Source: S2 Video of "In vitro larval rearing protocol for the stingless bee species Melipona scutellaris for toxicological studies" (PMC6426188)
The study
The authors work out how to rear larvae of this Brazilian stingless bee in acrylic plates, for use in pesticide tests. In stingless bees all the food a larva will eat is placed in its brood cell at once, as a liquid made of pollen, gland secretions and honey; the egg sits on this food and the cell is closed. Combs with eggs were collected to withdraw food, and combs with first instar larvae for transfer to the plates.

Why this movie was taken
It accompanies the description of the brood combs collected for the rearing. It appears to be a close-up, in ordinary light and colour, of neighbouring opened brood cells holding brood on larval food. No stain, marker or pesticide treatment is described for it. The bright white lines and spots are probably reflections of the lamp. There is one view, with no separate panels. The frame interval and total duration are not stated; an early frame has a scale bar that appears to read 1 mm.

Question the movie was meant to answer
What do the brood in these cells look like, and what, if anything, changes in them over time?

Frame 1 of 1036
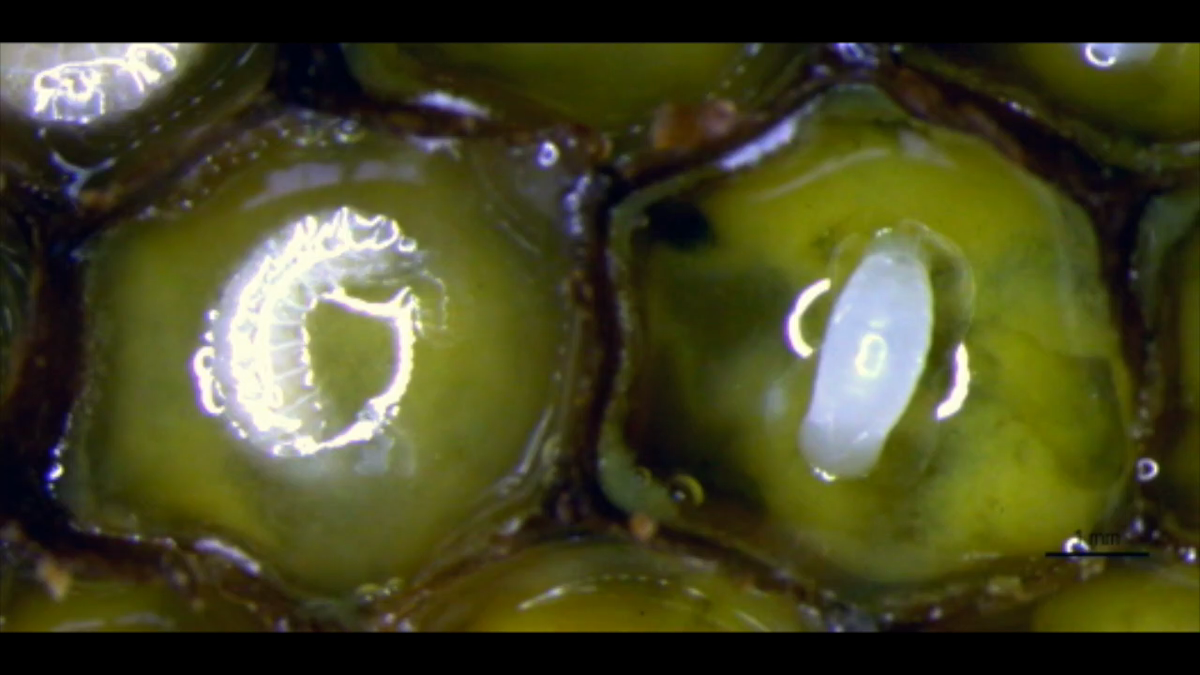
These are two mass-provisioned brood cells of *Melipona scutellaris*, each a closed economy inside walls of cerumen, the bees' wax-resin mixture. Nurse workers load the cell with liquid food, the queen lays on it and workers seal it, so the larva must hatch, float, breathe and feed without further care. Artificial rearing has to reproduce this in a plate, and the transfer depends on recognising young larvae. Here the opened cells let us ask what the brood looks like and whether it changes.

The neighbours are at different stages. One holds a hatched larva curled in a C on the food, its furrows marking body segments; its curved, legless body lies at the surface, where its spiracles can probably reach air while its mouth reaches food. The other holds a smooth, unsegmented body about 2.4 mm long by the scale bar, most likely an egg. Its middle is opaque, but both ends are greyer, translucent caps, as expected if fluid separates a well-formed embryo from the chorion (egg shell). Stingless bee eggs usually stand upright when laid, so its full-length view suggests it has tipped over, either late in embryogenesis or through handling. The clear film beside it is probably a food meniscus, though loosened shell is possible. Both food stores look plentiful, so little has been eaten; feeding or hatching movements cannot be judged from one frame.

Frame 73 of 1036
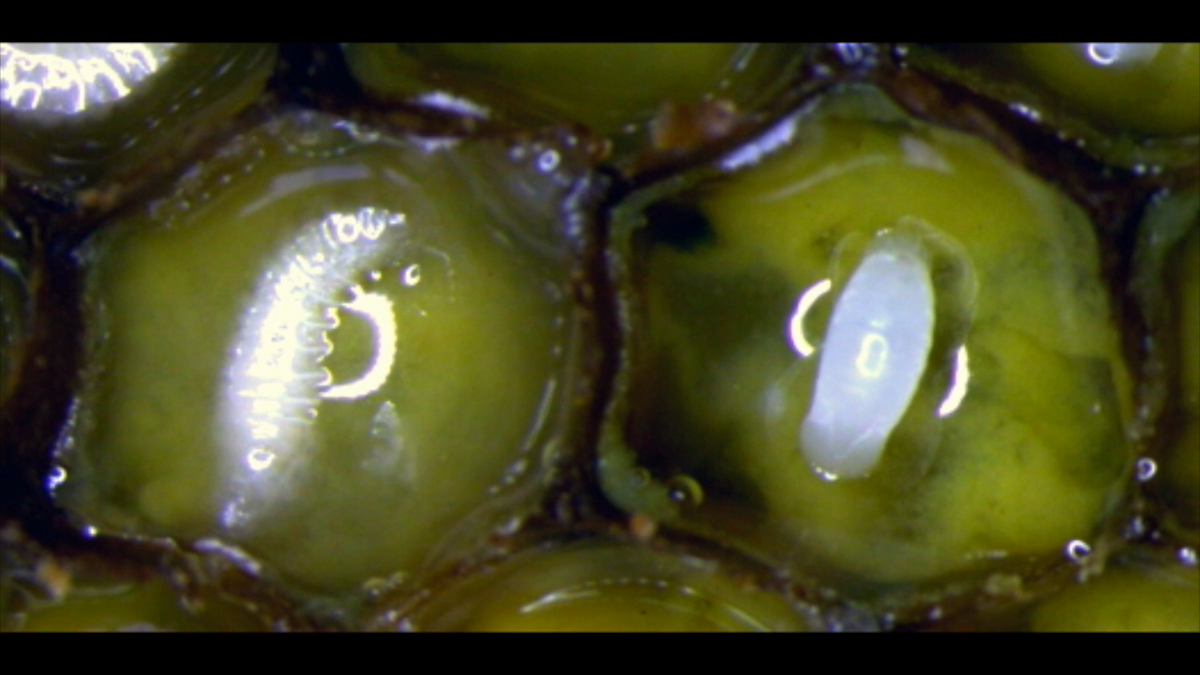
The hatched larva is alive and moving under its own muscle power. It first makes small flexions while still curled, then opens the C, so that its body lies as a gentle arc and the end that was tucked in now reaches toward the cell wall. The movie is a series of still images, each repeated for about ten frames, and the opening falls between two of them, so its speed is unknown. A legless bee larva does this with segmental body-wall muscles acting against pressurised haemolymph. Here the segment folds stand out along the inner edge of the curve, and the extended end blurs, probably dipping into the food. Such a stretch could bring the mouth to fresh food or shift the body at the surface, but the head cannot be identified securely and no swallowing is visible.

A second larva, at the edge of the view, also shifts while the cell walls stay put, so drift of the comb is not the cause. The smooth neighbour keeps its position and shape, and its film does not change, which fits an egg but does not prove it.

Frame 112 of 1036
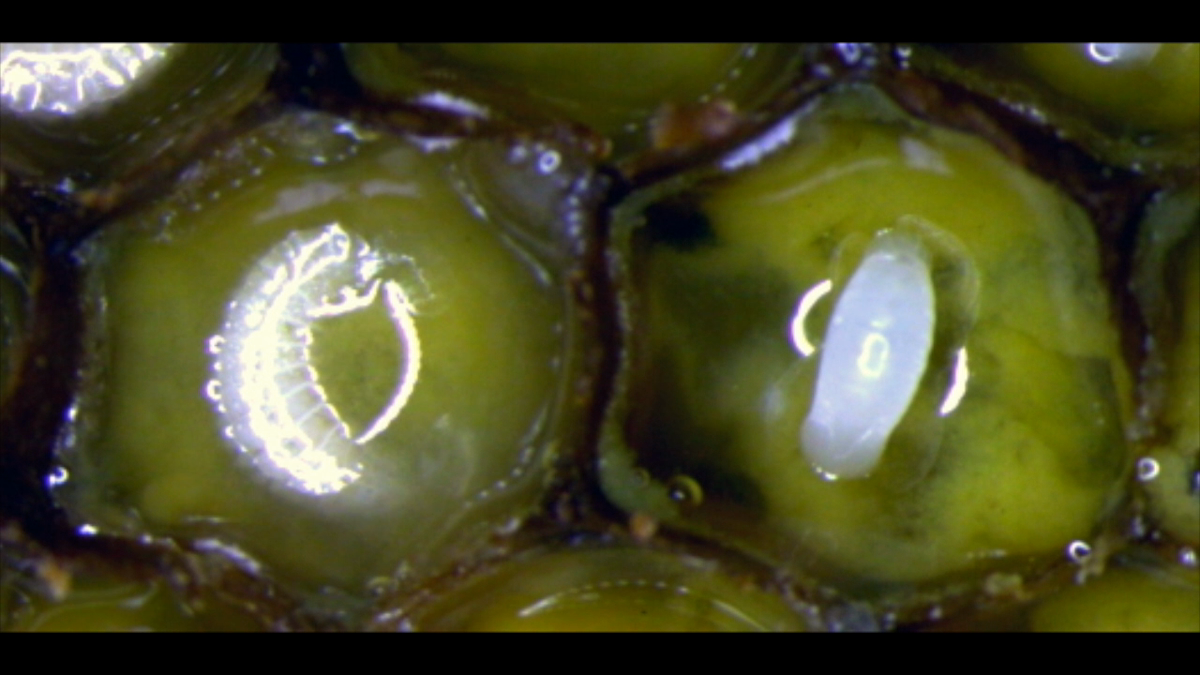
The larva reverses its stretch and curls again, so opening the C was one phase of a bending movement and not a lasting change of posture. Successive images catch its extended end along the near wall, then reaching inward across the food as the body bends, and finally out of sight in a pale haze in the food. The larva ends in a C, little changed between the last two images. Muscles on the inner side of the curve probably shorten while those on the outer side lengthen, since the inner segments bunch together. These are separate poses, so the path and speed between them are not recorded.

The food surface bends with the body, its curved meniscus inside the C widening as the larva curls, which supports the idea that the larva is held at the liquid's surface. The sweeping end is probably the head sampling new food, but no mouthparts or swallowing are visible, so repositioning remains possible.

The larva at the edge keeps shifting, while the smooth, egg-like neighbour shows no clear movement or change in shape.

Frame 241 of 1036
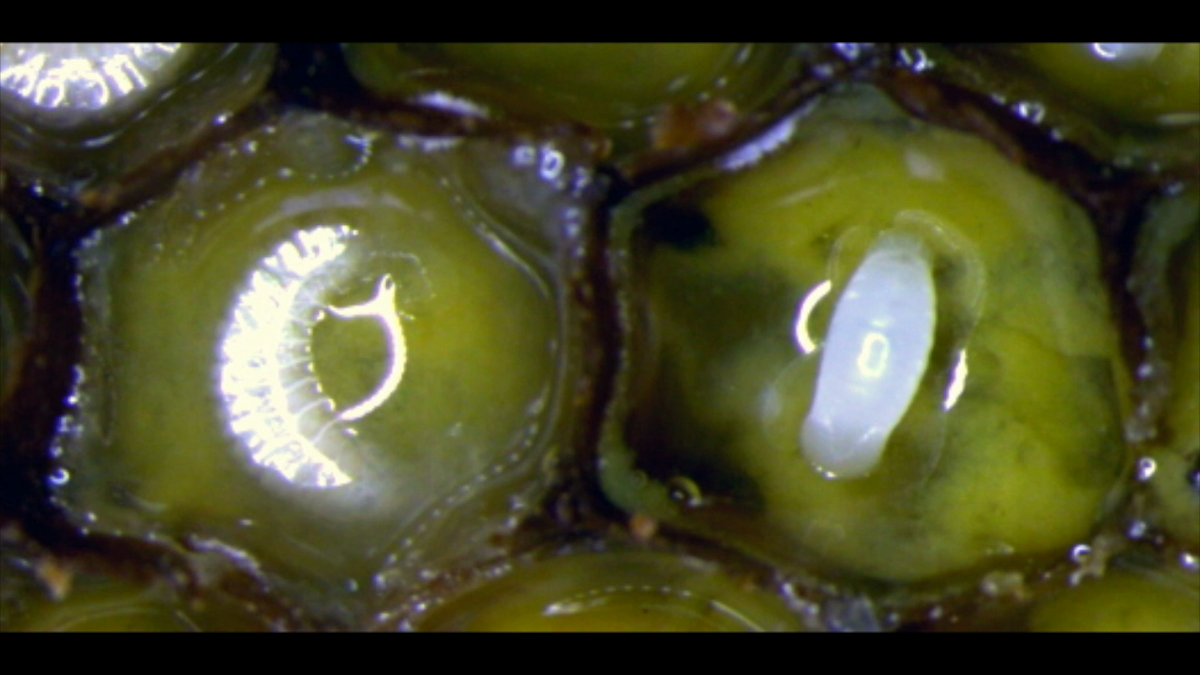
The larva keeps its C posture but does not lie still: successive images catch it in small whole-body flexions, after which it returns to much the same pose. The strongest comes around the middle of the interval, when the curl tightens, the upper end bends over and the meniscus inside the C distorts. This pose appears in only one image, with smaller changes just before and after it, and the C then stays nearly constant from image to image to the end. The outer flank alternates between a wet, speckled look and clear cross-folds, so the body probably also rolls slightly or its segments contract and relax, tilting the cuticle at the food surface. Its glare prevents separating these.

Such movements could stir food toward the mouth or keep the spiracles clear, but both are guesses. One end stays in the pale haze, no swallowing is visible, and the food store does not visibly shrink.

The larva at the edge also keeps moving. The egg-like neighbour remains almost motionless, with its film little changed and no sign of hatching.

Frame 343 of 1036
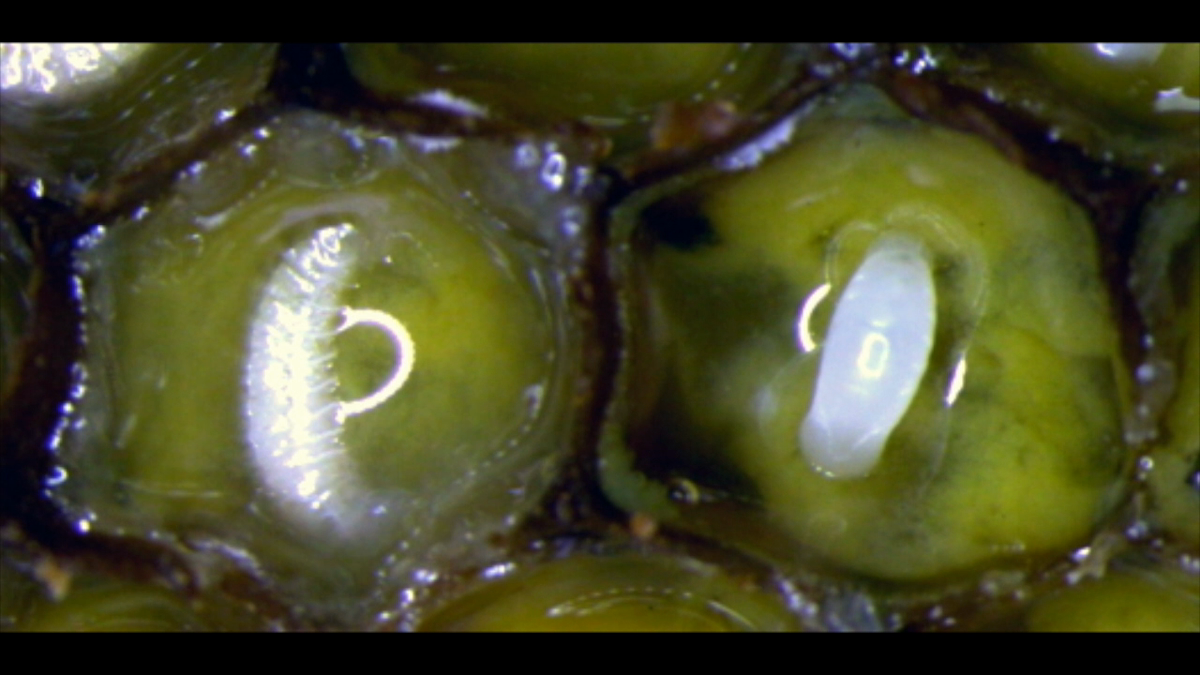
The larva keeps its C almost unchanged through most of this interval, then opens into a shallow arc over the last two images. It opens partly in the first and further in the second, so the opening is progressive, although its true pace is unknown. This resembles its first stretch, so opening and re-curling may be a repeated behaviour. The middle of the outer flank moves inward while the lower end stays veiled in pale haze, as expected if inner-side muscles relax and outer-side muscles shorten against the haemolymph.

The outer flank also changes from glaring, cross-folded cuticle to a smoother, duller strip, so the body has probably rolled or sunk slightly as it opened. The meniscus inside the curve contracts to a small, round loop, showing that the food surface still clings to the body. The movement could bring the mouth to fresh food, but no swallowing is visible.

The larva at the edge makes its largest shift so far: early on it withdraws completely from view, then returns only partly, so it too changes position in its cell. The egg-like neighbour stays still, with no sign of hatching.

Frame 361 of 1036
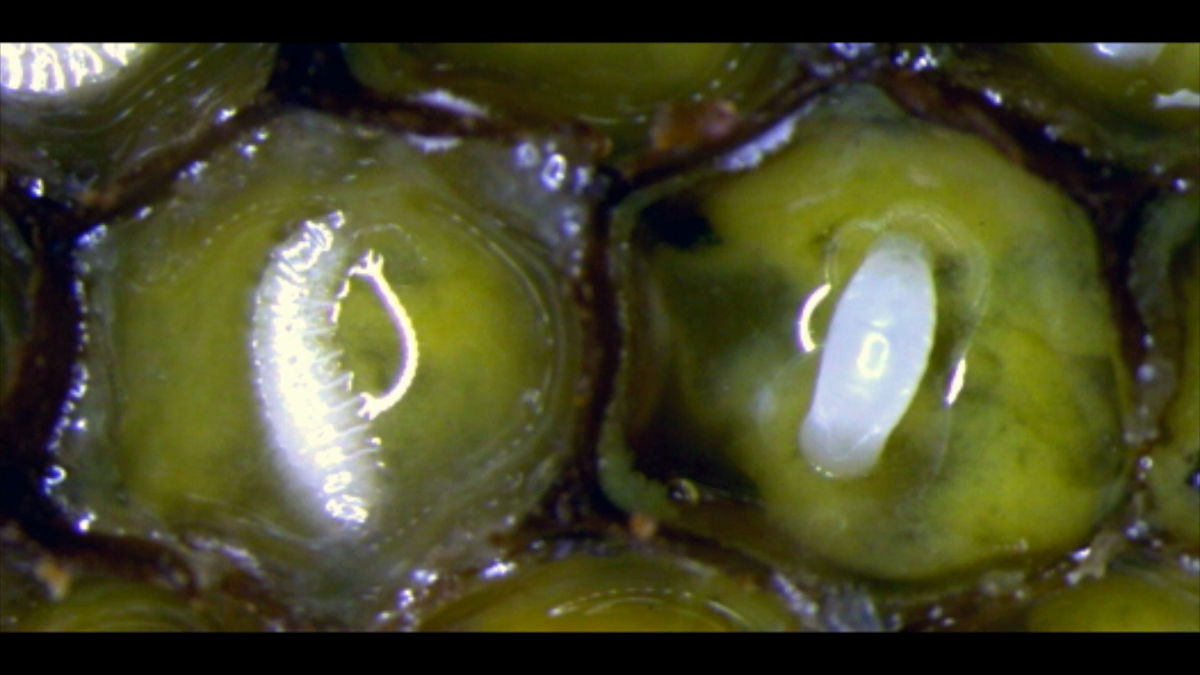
The larva carries its opening movement further and lifts its veiled end to the food surface. The C straightens and the body tilts slightly; the lower end, lost in pale haze before, now shows narrow, wrinkled segments. The haze was therefore probably a film of food over a submerged tip. The meniscus stretches from a small loop to a long arc pinned at separate folds, so the inner segments have spread apart, as expected when inner-side muscles relax and haemolymph pressure straightens the body. The same open pose appears in the last two images with only a slight change, so the larva was straight at both sampled moments, not merely passing through.

End to end the larva spans about 3 mm, not much more than the 2.4 mm egg-like neighbour, which fits a young larva. Head and tail still cannot be told apart. The images are separate stills, so the speed of straightening is unknown.

The edge larva shifts too, exposing clearer folds; the egg-like body stays unchanged.

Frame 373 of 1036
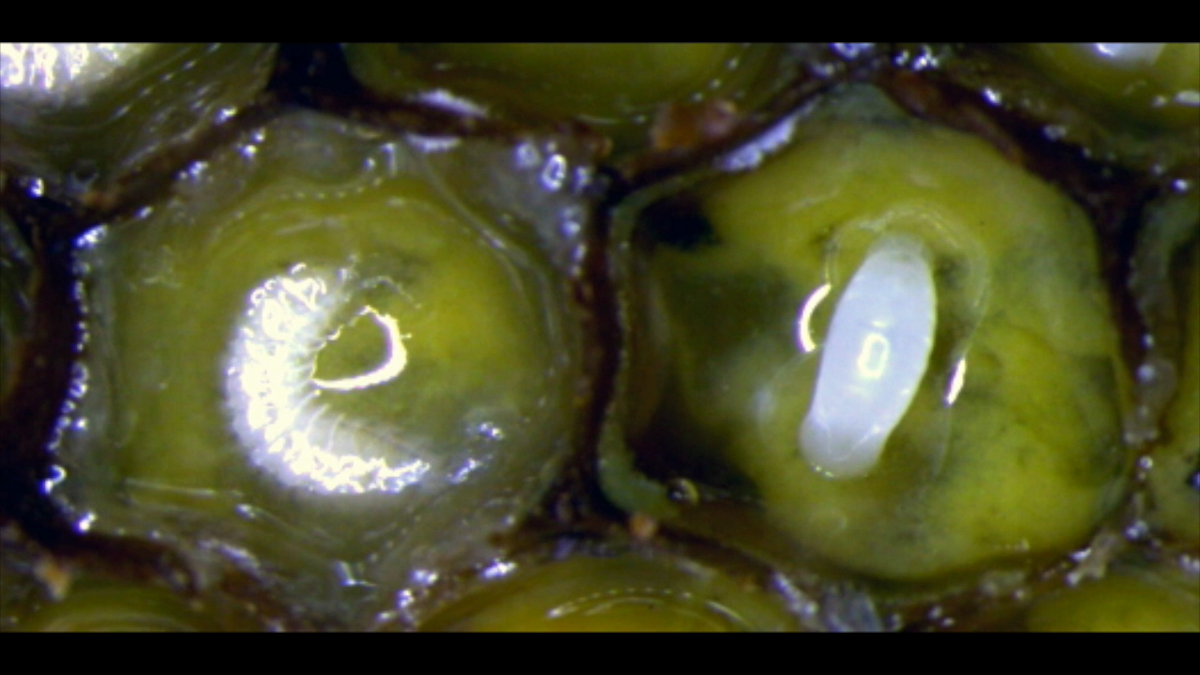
The larva curls back into its C, and tighter than before. The lower half swings inward and across the cell, the upper end draws in by about half a millimetre, and the middle of the back bows toward the near wall. Inner-side muscles have probably shortened against the haemolymph, since the inner folds now converge on the bend. The stretched and curled poses are consecutive still images, so the bend is certain but its speed and path are not recorded.

The meniscus shrinks from a long arc to a small loop pinned at the bend, and the surface ripples near the wall shift too, so the moving body drags the food surface. Glinting flecks lie beyond the lower end, where the tip probably slips back under a film of food. This fits repeated sampling or repositioning, but no mouthparts or swallowing are visible.

The edge larva's folds become less distinct, probably another small movement. The egg-like neighbour stays unchanged.

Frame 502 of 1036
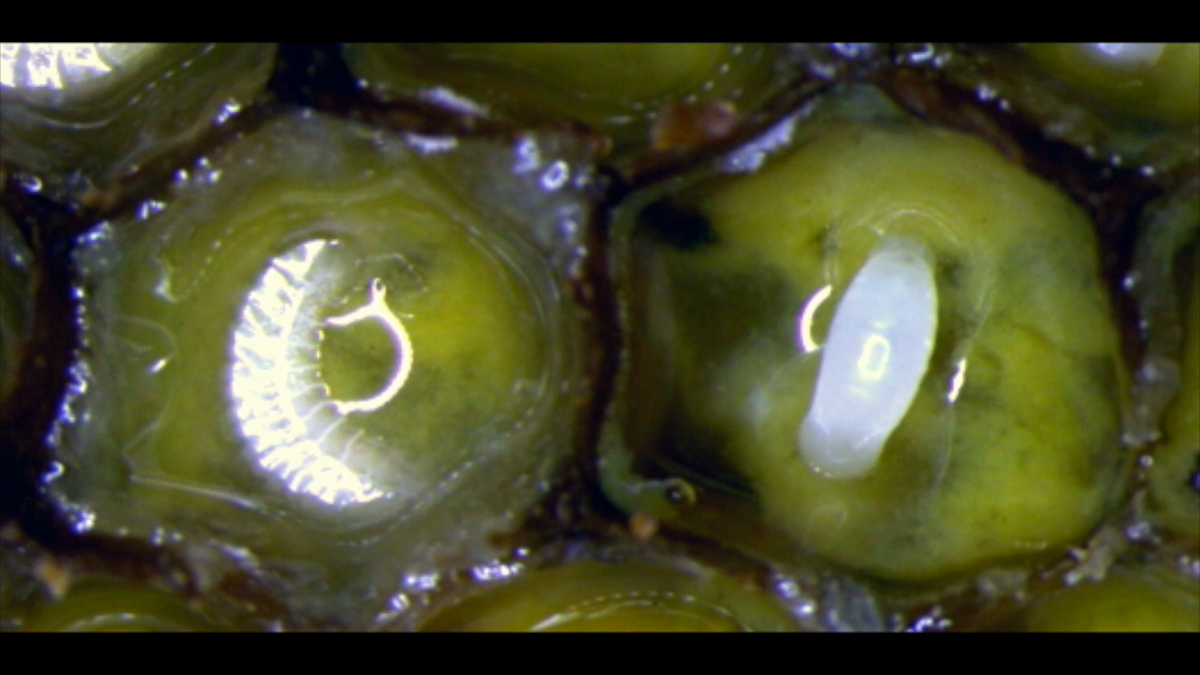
The larva loosens its tight curl over the first few images of this interval, then shows a more even, open C in every later image. The lower end draws back from its reach across the cell while the upper end lengthens, as expected if inner-side muscles relax and haemolymph pressure straightens the body. The outer flank then shows regular cross-folds, probably because the larva has rolled slightly and its segments have spread. Short movements between images could be missed, but the C is clearly its usual resting pose here.

The food surface settles along with the body. The meniscus first clings to a point on the lower segments, then slips off and rounds up, but stays pinned at a small knob just inside the upper end. That knob could mark a submerged tip, even the head, touching the surface, though a bubble or debris is possible. No rhythmic mouthpart movement or swallowing is visible.

The edge larva shifts, showing clearer folds. The egg-like neighbour keeps its shape and position.

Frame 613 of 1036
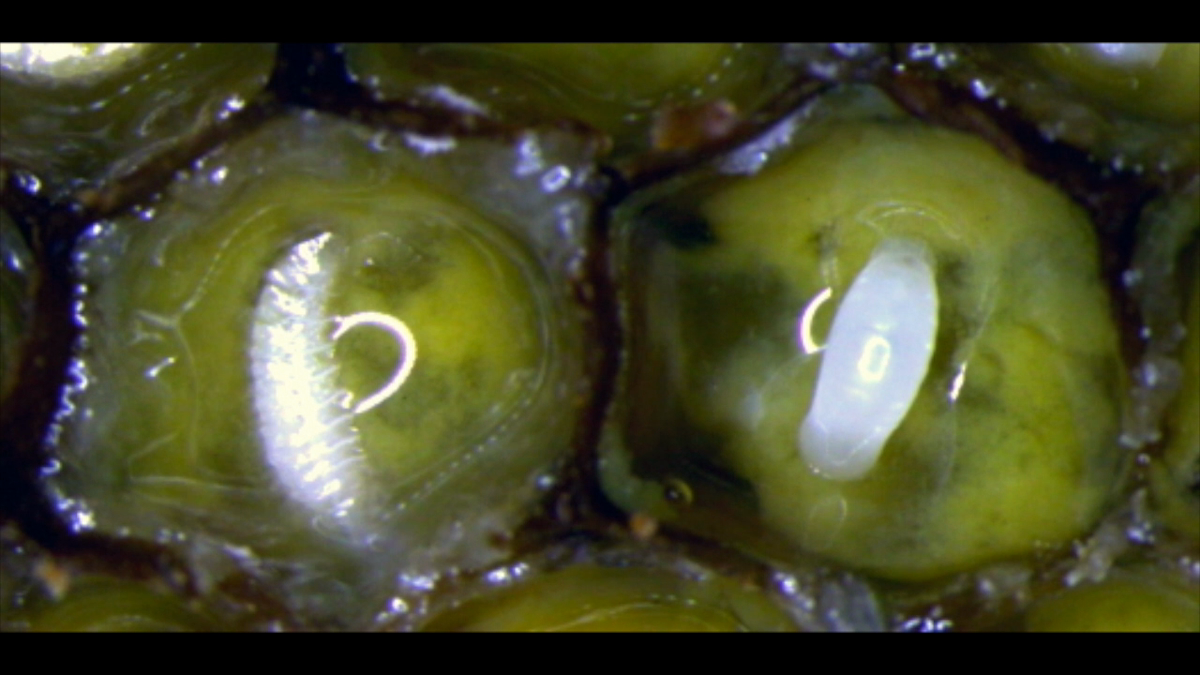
The larva again opens its C into a shallow arc, the third clear time. For most of the interval it only rocks slightly, its lower end shifting a little and the inner folds tightening and easing, so muscle tone varies even at rest. It then opens over the last two images, further in the second than in the first; the time this took is not recorded. The middle of the back moves inward and the lower end swings toward the near wall, probably as inner-side muscles relax and outer-side ones shorten. The outer flank turns dull and blurred, starting along its lower edge in the image before the opening, so the larva probably rolls or sinks partly under the food.

The knob at the meniscus detaches, rejoins and dwindles to a faint spot as the body opens. A submerged tip touching the surface and then withdrawing would explain this, but so would a bubble or clinging membrane. No swallowing is visible.

The edge larva briefly leaves the view and returns, so it is still shifting. The egg-like neighbour stays almost motionless and unhatched.

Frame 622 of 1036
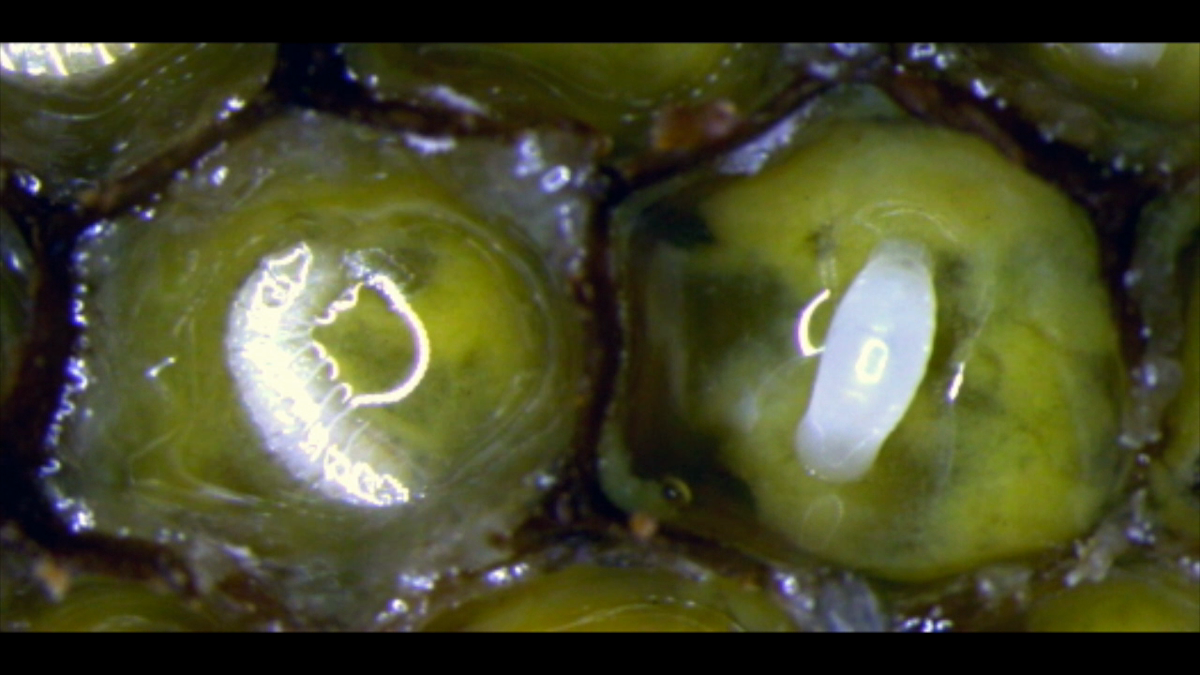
The larva curls back into its C, so this opening was again reversed. The lower end swings inward from the near wall while the middle of the back bows outward, as expected if inner-side muscles shorten against the haemolymph. The lower tip, hazy before, now shows crisp, wet segment outlines, so it has probably risen through the food film as the body rolled. Open and curled poses are consecutive still images, so the speed is unknown.

The meniscus widens and scallops between the inner folds, whereas an earlier curl shrank it; its size therefore depends on where food clings to the body as well as on curvature. A rough, glinting patch appears just inside the upper end, possibly where a submerged tip disturbs the surface, though bubbles could look similar. No swallowing is visible.

The edge larva shows clearer folds, probably after another small shift. The egg-like neighbour makes its first distinct movement, a step of about 0.03 mm with a slight turn. The food around it moves in the same image while the cell walls stay put, so the food is probably carrying the egg; nothing yet shows the embryo moving.

